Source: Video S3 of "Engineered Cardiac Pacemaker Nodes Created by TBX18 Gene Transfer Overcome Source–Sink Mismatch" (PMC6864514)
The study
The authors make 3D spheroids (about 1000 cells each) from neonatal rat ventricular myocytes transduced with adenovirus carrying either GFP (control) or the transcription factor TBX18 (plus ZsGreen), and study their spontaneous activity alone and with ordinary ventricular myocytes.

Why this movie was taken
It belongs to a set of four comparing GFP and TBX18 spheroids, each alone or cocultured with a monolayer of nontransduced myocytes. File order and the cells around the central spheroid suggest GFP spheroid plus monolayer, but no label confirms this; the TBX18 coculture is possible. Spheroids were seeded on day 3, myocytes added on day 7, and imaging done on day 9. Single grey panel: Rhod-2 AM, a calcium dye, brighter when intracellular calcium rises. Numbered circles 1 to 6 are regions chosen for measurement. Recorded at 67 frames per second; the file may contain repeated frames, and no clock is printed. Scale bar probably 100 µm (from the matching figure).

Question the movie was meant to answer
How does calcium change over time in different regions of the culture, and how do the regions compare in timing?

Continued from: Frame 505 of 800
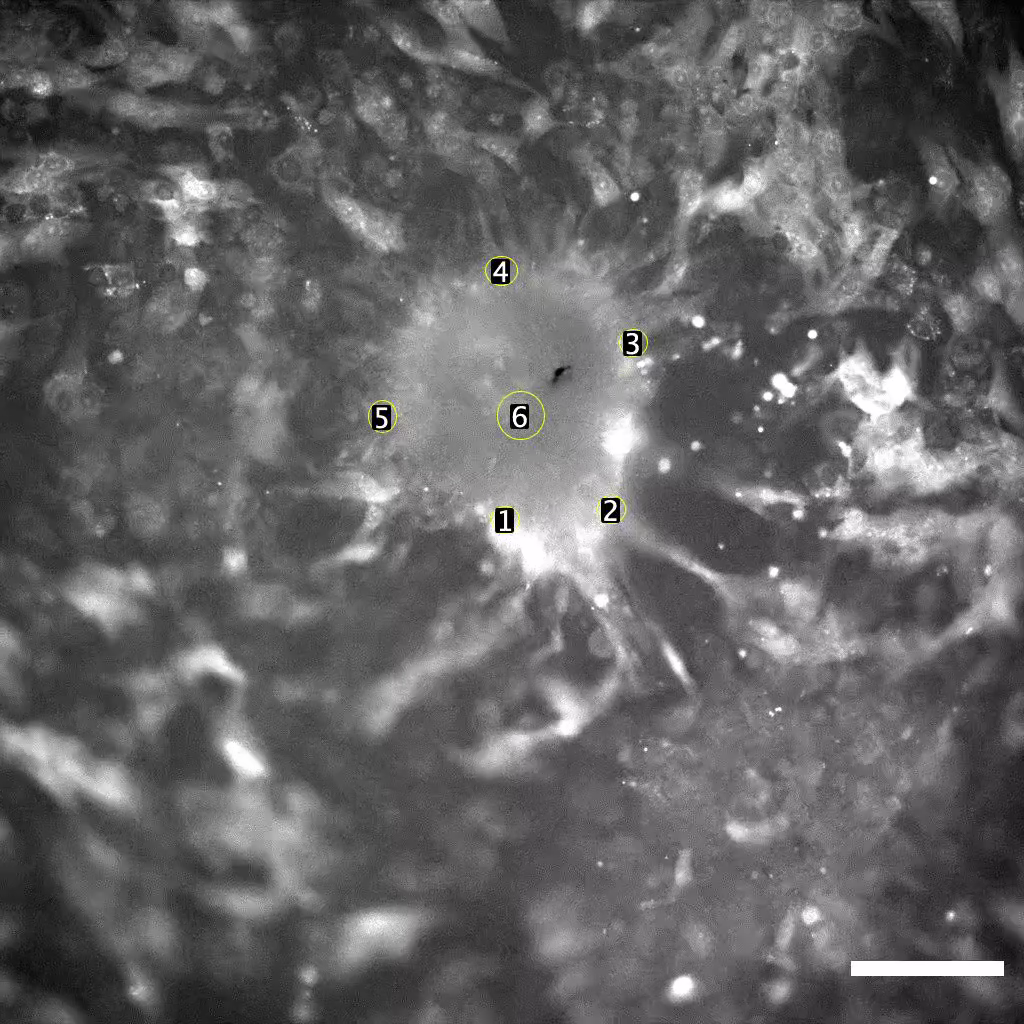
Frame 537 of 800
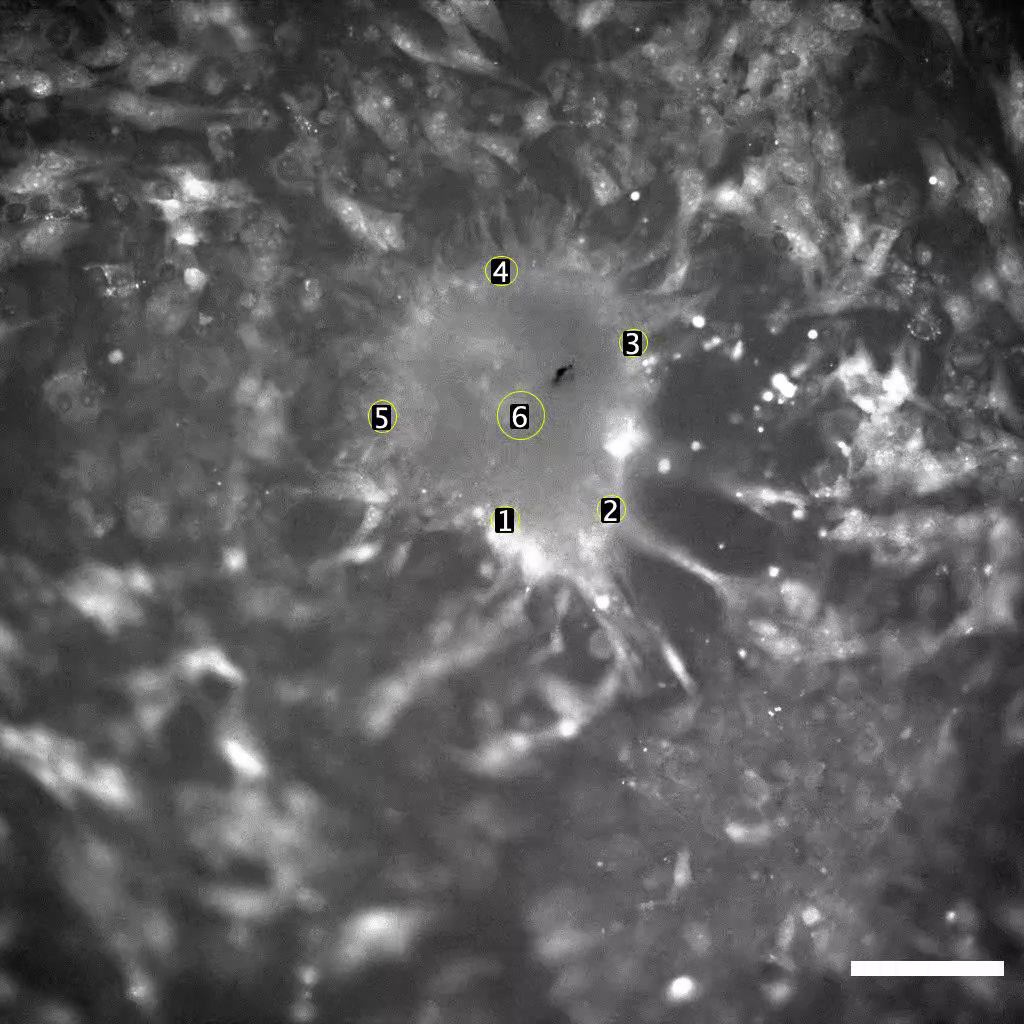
The myocytes complete their third calcium release, contract, and move into clearance. Rhod-2 peaks in the spheroid within a few frames and is almost back to rest there by the end, at about a tenth of its rise. The sheet facing regions 2 and 3 peaks by about the first third of the interval, then falls to about 30%, so the very bright cell regains dark internal detail. The sheet beyond region 1 rises more slowly, peaks last and still keeps about two fifths.

This slow far side recurs in all three beats, so it is a stable property of those cells. Because they start rising close to the spheroid's own onset, slower calcium release and removal explain it better than a long route of excitation. The edge near region 1 and the cleft are pulled by up to about a micrometre and are back by the end, so calcium-bound troponin has driven a twitch.

The release is smaller than in the first beat, by about 10 to 40% in the sheet and 10 to 20% in most of the spheroid, although resting Rhod-2 in the sheet has not dropped. SERCA and the sodium-calcium exchanger have nearly finished recovery in the spheroid but not in the sheet, and the spheroid adds no extra beat.

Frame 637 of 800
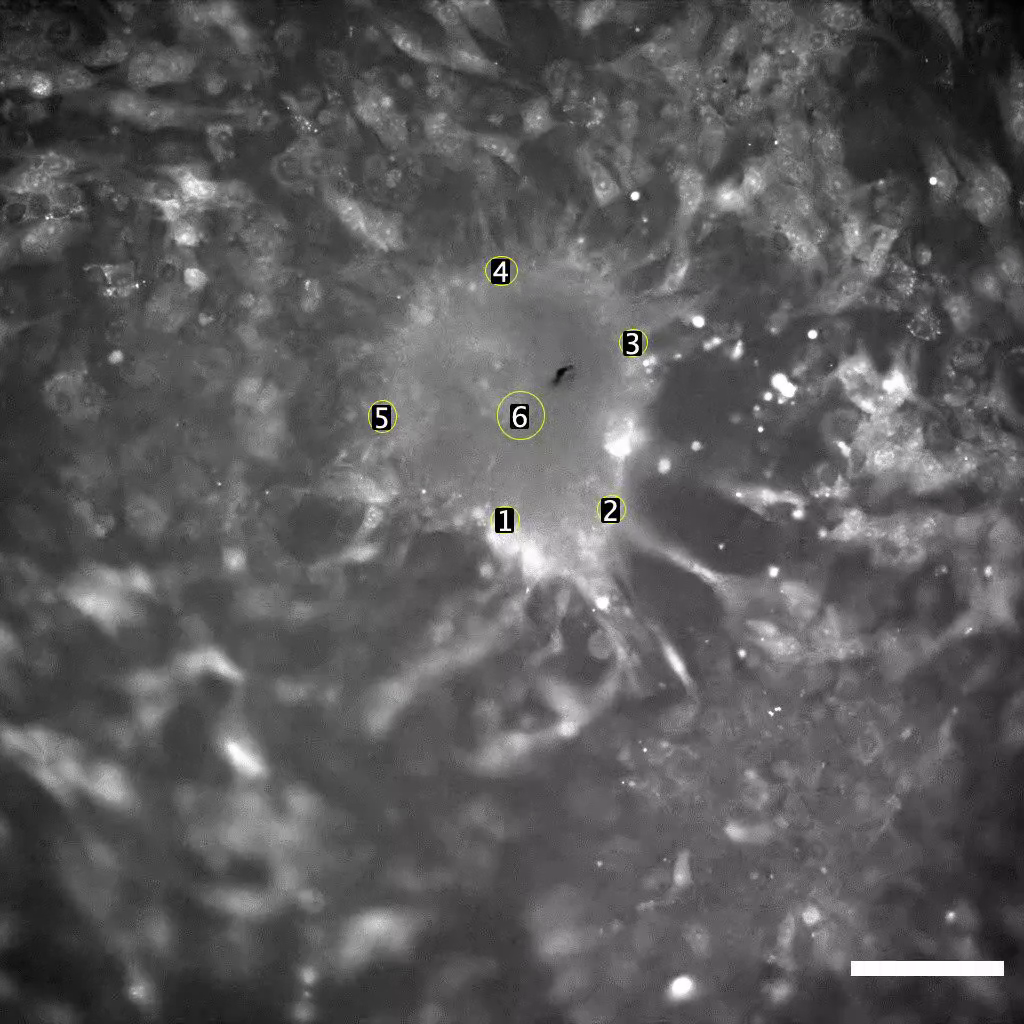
The myocytes complete clearance of the third transient and return to diastole, with no new upstroke in the spheroid or sheet. Rhod-2 falls by similar amounts in the late-firing sheet beyond region 1 and in the sheet facing regions 2 and 3, mainly over the first third of the interval, then nearly levels off. The spheroid dims less because it had almost recovered already.

The far side has now been the last to recover after all three beats, so slow recovery is a stable property of those cells, probably reflecting slower calcium release and removal. The far cells settle without a second bump, which argues against large spontaneous releases from an overfilled sarcoplasmic reticulum, although small ones could be missed. SERCA and the sodium-calcium exchanger therefore probably restore balance after each beat.

The last upstroke is at most about 2 s back, so a fourth beat is not yet due. The spheroid's silence again cannot separate GFP from a slow TBX18 pacemaker.

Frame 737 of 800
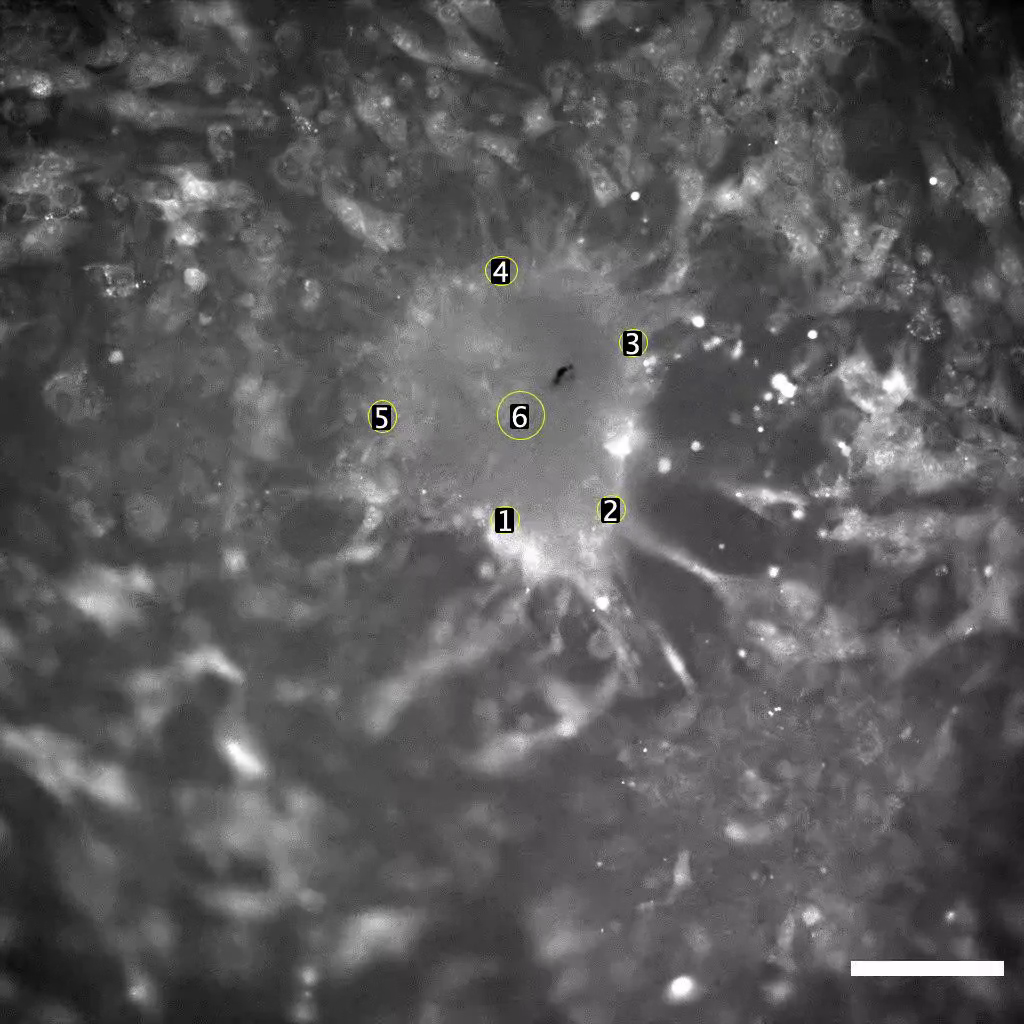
The culture rests in diastole, and the fourth beat is now about due. Rhod-2 holds level in the rim, core, bridges and both the early- and late-firing sheet. The very bright cell facing regions 2 and 3 keeps its dark internal detail, and the bridges and the core's cleft show no twitch.

About 235 frames have passed since the third upstroke (up to 3.5 s), already longer than the first cycle and close to the second. This supports a slow, slightly variable trigger. The cells have probably long since refilled their sarcoplasmic reticulum and recovered their calcium channels, so they are more likely waiting for a depolarising stimulus than refractory. A weakly automatic myocyte, possibly outside the field, may be drifting toward threshold, but Rhod-2 cannot show that voltage change.

The spheroid has now stayed silent through three long pauses. That fits a driven GFP spheroid, though a slow TBX18 pacemaker remains possible.

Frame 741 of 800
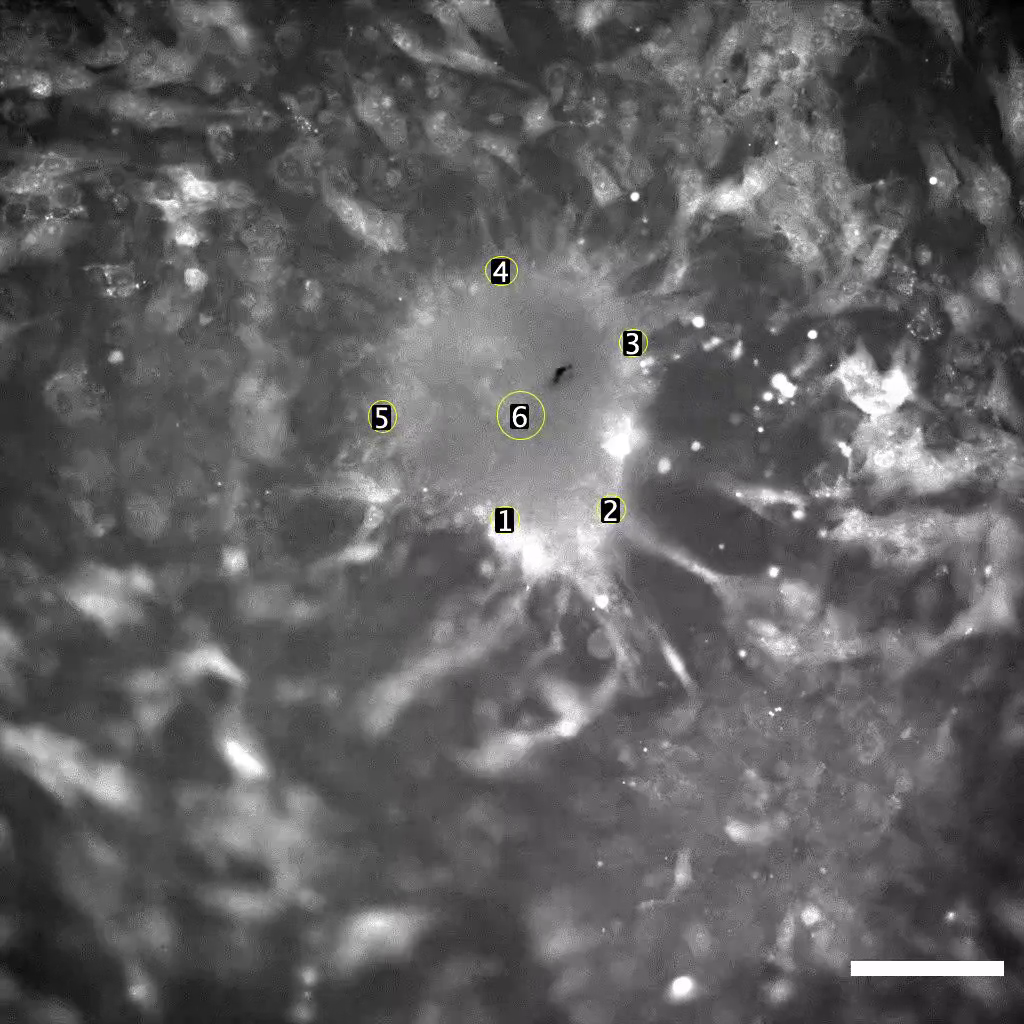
The culture fires its fourth calcium transient, and the myocytes facing regions 2 and 3 again lead. At frame 739 Rhod-2 has reached about 60 to 75% of its peak in the very bright cell across the gap, its neighbours and the cells past region 3. The sheet beyond the bridges is at a similar stage. The core and rim regions stand at about 20 to 50%, with region 3 lowest, and most of the sheet beyond region 1 at about 20 to 45%. Two frames later the core is nearly at its peak and the rim at about 60 to 75%, while the far sheet is only about half way. Rounded bodies barely change.

The lag of roughly one to two frames, 15 to 30 ms or less if frames repeat, fits current from coupled sheet cells bringing the spheroid to threshold, after which L-type calcium entry triggers ryanodine-receptor release. Slower release could mimic part of the delay, but the spheroid's thickness does not hide the core, which rises at least as fast as the rim.

This cycle lasted about 236 frames, against roughly 218 and 242 before, so the trigger remains slow and slightly variable. The recurring order favours a driven spheroid, consistent with GFP, though the pacemaker site itself remains unseen.

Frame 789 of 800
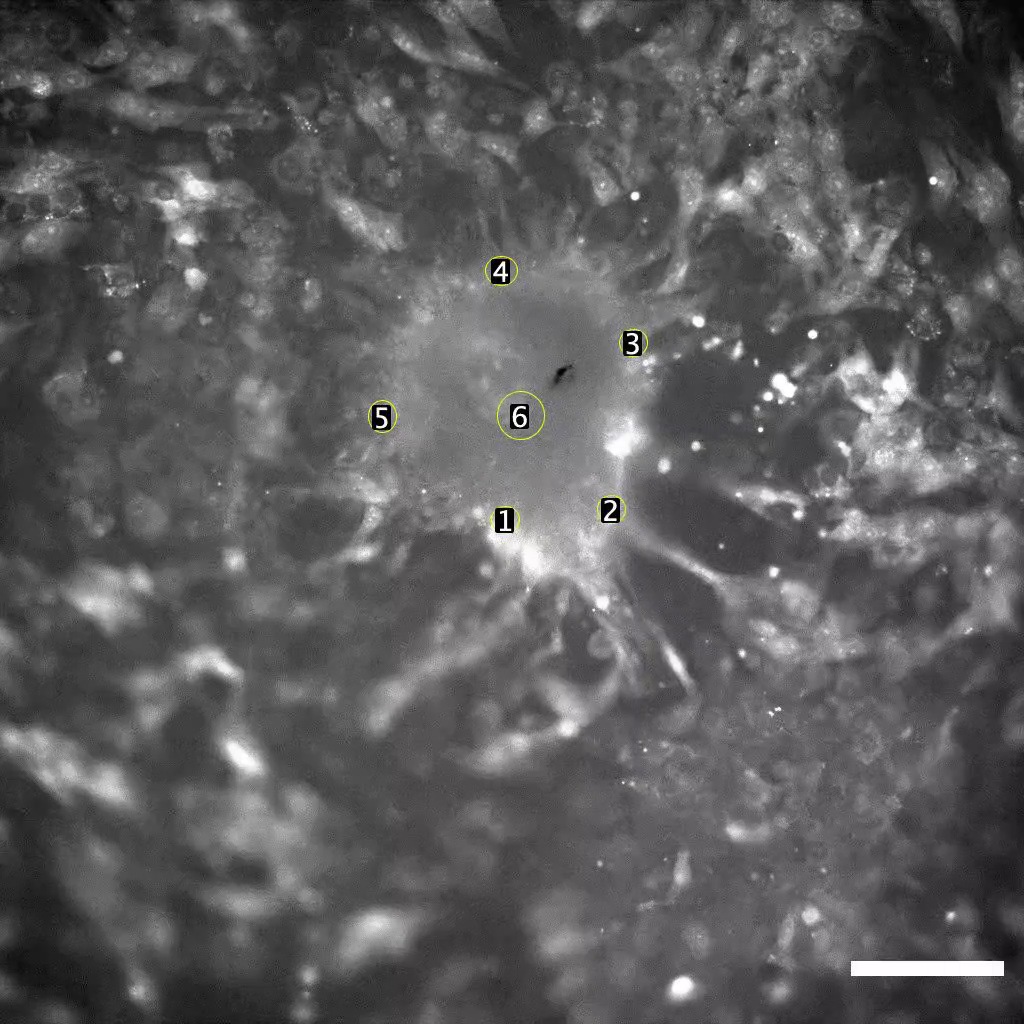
The myocytes finish their fourth calcium release and clear most of it, with the same regional order as before. Rhod-2 keeps rising in the sheet facing regions 2 and 3 for about the first quarter of the interval, then falls, so the very bright cell there regains dark internal detail by frame 765. The spheroid rises faster and clears sooner, reaching about a sixth of its rise or less in most regions by the end. The sheet beyond region 1 rises most slowly and keeps about a fifth to a third, fitting slower calcium handling in those cells.

The edge near region 1, the bridges and the core's cleft shift by up to about a micrometre near the peak and return, so a twitch accompanies the transient.

There is no strong-weak alternation; instead each of the four releases is weaker than the last across most of the culture. The fourth is about a quarter to a half smaller than the first in the sheet and roughly 15 to 30% smaller in most of the spheroid, and its rise is slower. Resting Rhod-2 in the sheet and the dead-looking rounded bodies hold nearly constant, so bleaching alone is an unlikely cause. The cells are probably releasing less calcium, perhaps because of strong illumination. The spheroid adds no separate beat in this interval of at most 0.7 s, still consistent with a driven GFP spheroid, but its identity remains unproven.

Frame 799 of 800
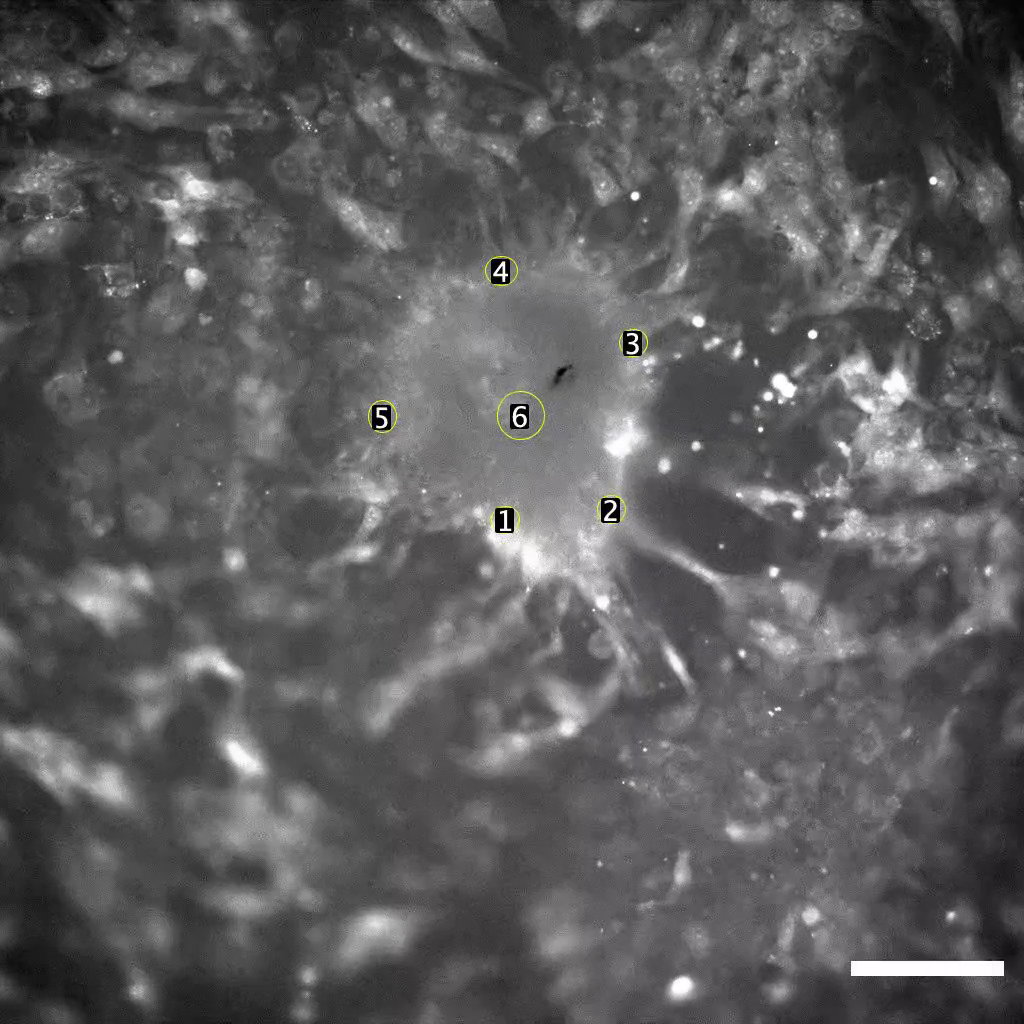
The myocytes are in the slow tail of calcium clearance as the recording ends. Rhod-2 dims slightly over at most 0.15 s in both the late-firing sheet beyond region 1 and the early-firing sheet, which still hold about a tenth to a fifth of their transient. Most of the spheroid is nearly level, and no clear twitch is seen. SERCA and the sodium-calcium exchanger are probably working on little remaining excess calcium, so a return to rest is likely but not recorded.

Across four beats, the sheet facing regions 2 and 3 and beyond the bridges led, the core and rim of the spheroid followed within about two frames, and the far sheet started near the spheroid's onset but peaked and recovered last. Each beat was weaker than the one before in most of the culture. The spheroid never fired visibly alone and showed no slow rise before a beat. This favours a coupled spheroid driven from the sheet, as expected for GFP. However, the pacemaker was not seen, so neither its site nor the spheroid's identity is proven.

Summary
The neonatal rat myocytes fire together in slow, brief beats, then rest for long pauses. Upstrokes begin near frames 41, 259, 502 and 738 (at most about 0.6, 3.9, 7.5 and 11 s), giving intervals of about 3.3 to 3.6 s, or 17 to 18 beats per minute. The rate is higher if frames repeat. In each beat, Rhod-2 rises first or fastest in the sheet facing regions 2 and 3 and beyond the bridges. The core and rim of the spheroid follow within about two frames, and the sheet beyond region 1 rises most slowly and peaks last. The spheroid peaks and clears before the sheet. Each beat is weaker than the one before in most of the culture; the fourth is about a quarter to a half smaller than the first in most of the sheet.

From other work, action potentials pass through gap junctions, and L-type calcium entry triggers ryanodine-receptor release. SERCA and the sodium-calcium exchanger then remove calcium, probably explaining the slower decay (frames 57–93, 295–395, 525–637 and 765–799). Twitches of up to about a micrometre follow each upstroke. No region visibly fires alone. The spheroid is probably driven from the sheet, consistent with GFP, but the pacemaker is unseen and TBX18 cannot be excluded.

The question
The movie largely answers this. Spheroid and sheet share the same four beats and return near rest between them (frames 193–257, 395–501 and 637–737). The sheet leads the spheroid by about half a frame to two frames, up to about 30 ms. In the first two beats it is already rising at frames 41 and 259 while the spheroid is still at rest; in the last two it is further advanced at 503 and 739. Row-by-row camera readout probably exaggerates the lead in parts of the sheet, but cells level with the spheroid also lead.

Within the spheroid, regions 1 to 6 rise within about a frame of each other. The core (6) and region 5 are as early as any, and region 3, nearest the early sheet, is usually among the last. The core's rise, about 15%, looks weak only against its bright background. The sheet beyond region 1 starts with the spheroid in the first two beats and somewhat later in the last two, so most of its late peak is slow rise rather than late onset. Sampling every second frame and possible repeated frames limit finer ordering.

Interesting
1. The sheet-to-spheroid lag is long for the distance. Neonatal rat myocyte layers can conduct at about 23 cm/s (PMC10240081), which would cross the roughly 0.2 to 0.3 mm here in one or two milliseconds. Weak coupling, or a large spheroid loading a thin source of current, could hold it back; slower calcium release could mimic this. Region 3 rising late suggests entry elsewhere, perhaps through the bridges near region 1. I am fairly sure of the lead, not its cause. Fast voltage imaging with connexin-43 staining would test it.

2. The transients shrink and slow beat by beat while resting signal in the sheet and the rounded bodies hardly changes. Bleaching alone should dim these too, so lower calcium release is likelier, perhaps from light damage. Two companion movies with regular transients also weaken, one with a different, irregular rhythm and one of a separate spheroid, which points to recording conditions. I am sure of the decline, less of the cause. Repeating it at lower light, with a caffeine pulse to measure stored calcium, would decide.

3. No slow calcium rise precedes any beat here. In a companion coculture movie, Rhod-2 creeps up before the last two of six beats, most clearly in the spheroid, to about a quarter to a third of the coming peak. In sinoatrial cells, local diastolic releases drive the sodium-calcium exchanger and speed the approach to threshold (PMC5612473). The contrast fits a GFP spheroid here and a TBX18 one there, but neither file is labelled. Blocking ryanodine receptors or the exchanger would test the link.

